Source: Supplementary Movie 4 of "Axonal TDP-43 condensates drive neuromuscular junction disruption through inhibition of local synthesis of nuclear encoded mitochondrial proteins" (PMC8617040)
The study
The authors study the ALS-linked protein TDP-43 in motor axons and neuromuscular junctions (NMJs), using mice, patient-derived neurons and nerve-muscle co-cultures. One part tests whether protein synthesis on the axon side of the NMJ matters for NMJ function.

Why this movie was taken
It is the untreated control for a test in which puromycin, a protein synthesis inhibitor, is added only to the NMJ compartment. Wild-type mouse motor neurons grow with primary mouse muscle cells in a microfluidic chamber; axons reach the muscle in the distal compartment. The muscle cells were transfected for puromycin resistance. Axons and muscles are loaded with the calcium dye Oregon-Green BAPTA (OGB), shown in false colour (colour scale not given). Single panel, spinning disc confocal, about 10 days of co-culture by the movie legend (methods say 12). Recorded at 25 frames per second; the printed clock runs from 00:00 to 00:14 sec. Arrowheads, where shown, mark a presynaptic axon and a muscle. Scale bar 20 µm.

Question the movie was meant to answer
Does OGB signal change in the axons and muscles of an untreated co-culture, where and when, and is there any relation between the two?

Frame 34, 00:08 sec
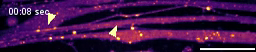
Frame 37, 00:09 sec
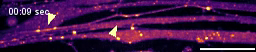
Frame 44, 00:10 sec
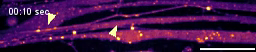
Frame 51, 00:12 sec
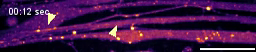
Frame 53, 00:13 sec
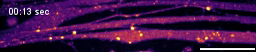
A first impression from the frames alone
Axons fire strongly in the untreated control, but no muscle calcium response or twitch follows. Seen: after about 7 s of rest, OGB rises in many axonal processes, peaks near 00:09 and is still raised at 00:14. The interiors of the adjacent bands stay at their starting level and no edge shortens. Earlier notes record that this contradicts the legend (axon and muscle active together) and that the companion puromycin-labelled movie shows a fibre-wide rise. Known: at working junctions, motor axon firing normally excites muscle within milliseconds. Inferred: the two files may be exchanged, or these axons lie on the muscle without working junctions, or release is subthreshold. The clock spacing is about a quarter second per file frame, so a single very short transient could be missed, but a muscle response to a burst lasting over a second should not be.

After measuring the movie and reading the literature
Control and puromycin movies appear to be swapped
In this "untreated" movie the nerve fibres light up with calcium while the muscles stay silent, but the paper's own figure shows this same field as its puromycin-treated example, so the two movie files were very probably exchanged.

The first reader saw motor axons light up in an untreated nerve-muscle culture while the muscles stayed quiet. Two checks could not be made: there is no acquisition metadata, and the published figure could not be registered to the movies numerically.

The observation holds for one axonal event in one movie. The oblique axon rises from about 35 to 88 on the colour index between frames 31 and 37 and keeps 48% of that rise at the end. None of three visible muscle bands rises as a whole. The muscle is not perfectly flat: one top-band box rises 3.0%, and the left core of the middle band 4.2%. Profiles show that a larger rise at the middle band belongs to its rim; I infer spill-over for the others. The lowest band does not move; a 0.16 px shift in the middle band is ambiguous.

The same measurement does find a muscle response elsewhere. In Movie 5, labelled puromycin-treated, one of two measured muscles brightens by up to 45% for about six frames. Its neighbour stays silent, so silence beside active axons is not unusual.

The source figure explains the contradiction. Both movie fields match the opposite row of Fig. 6f, both traces in Fig. 6g have the corresponding pattern, and both legends describe the other file. I conclude, at about 93%, that the two files were exchanged. The first reader listed this as one possibility; the headline, failed transmission in a control, is not supported. The event is already in the paper as the treated example. The group result in Fig. 6h was not tested here.

The printed clock is probably slow. Methods give 25 frames per second, and the published decay fits Movie 4 only if file frames are roughly raw frames. The clip would then last about 2.3 s, so 'a burst lasting over a second' should not be inferred. This rests on a curve read by eye.

The cause of the silence is untested. Puromycin, an axon merely passing by and weak release all fit. Even in Movie 5, cause and effect are not shown: the muscle reaches half-rise at frame 29, the contact spot and axons at 30-33. The published control trace has a second muscle spike without a clear neuron peak. Earlier work describes spontaneous twitching regardless of innervation. I found no correction notice in one search. What remains is a labelling note for anyone reusing these two files.

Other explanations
1. File labels correct; figure rows and both legends wrong (about 5%). For: the file labels; muscle silence also occurs in Movie 5 (1 of 2 measured muscles) and about a quarter of control muscles lack activity (Fig. 6h). Against: 2 of 2 fields, 2 of 2 traces and 2 of 2 legends disagree with it. Only metadata can settle it.
2. A wrong match by eye, the figure showing similar but different fields (about 2%). Against: several independent landmarks and the same activity pattern in both fields. Registration could not be run.
3. A muscle event missed by sampling (under 2%). Against: the Movie 5 muscle event spans about 6 file frames, and the plotted muscle trace in the matching panel is flat. This rival concerns only the observation.
4. Display artefact hiding a muscle rise (under 1%). Against: muscle index 71-122 is unsaturated. A subthreshold or very local muscle response is below what this can test.
5. Axon without a working junction, or weak release: not excluded as the cause of silence, and compatible with the exchange. The paper names NMJs from axon endings with high basal OGB, which does not prove a synapse.

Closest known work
Nearest: PMC8617040 (source, opened): same field and axon-only event, shown as puromycin-treated; only the file label differs. What is left as new is a labelling discrepancy, not biology. PMC4359927 (opened in part): compartment co-culture with bursting contractions in innervated muscles and weaker spontaneous twitching regardless of innervation; supports unpaired activity as ordinary, but measured by contraction in the passages read. PMC10233987 (opened in part): later review of axonal TDP-43 that cites these findings; no exchange mentioned in the passages read. PMC6516829 (abstract only): calcium imaging of connectivity in 3D human co-culture. No correction notice found in one search of open PMC papers.

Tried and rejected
Middle-band calcium rise: rim process on cross-profiles. Band-wide twitch: not found in the lowest band; the middle band's 0.16 px is ambiguous. Frozen frames: none. Movies 2-3: different experiment. First movement run failed on a software argument, repeated in a check. Numerical figure registration: impossible, no figure files in sandbox. Discarded as touching drawn arrowheads: the left-sheet box in Movie 4 and the 'horizontal' box in Movie 5; the automatic left-structure mask is not used for counting events because it may include annotation and noise.

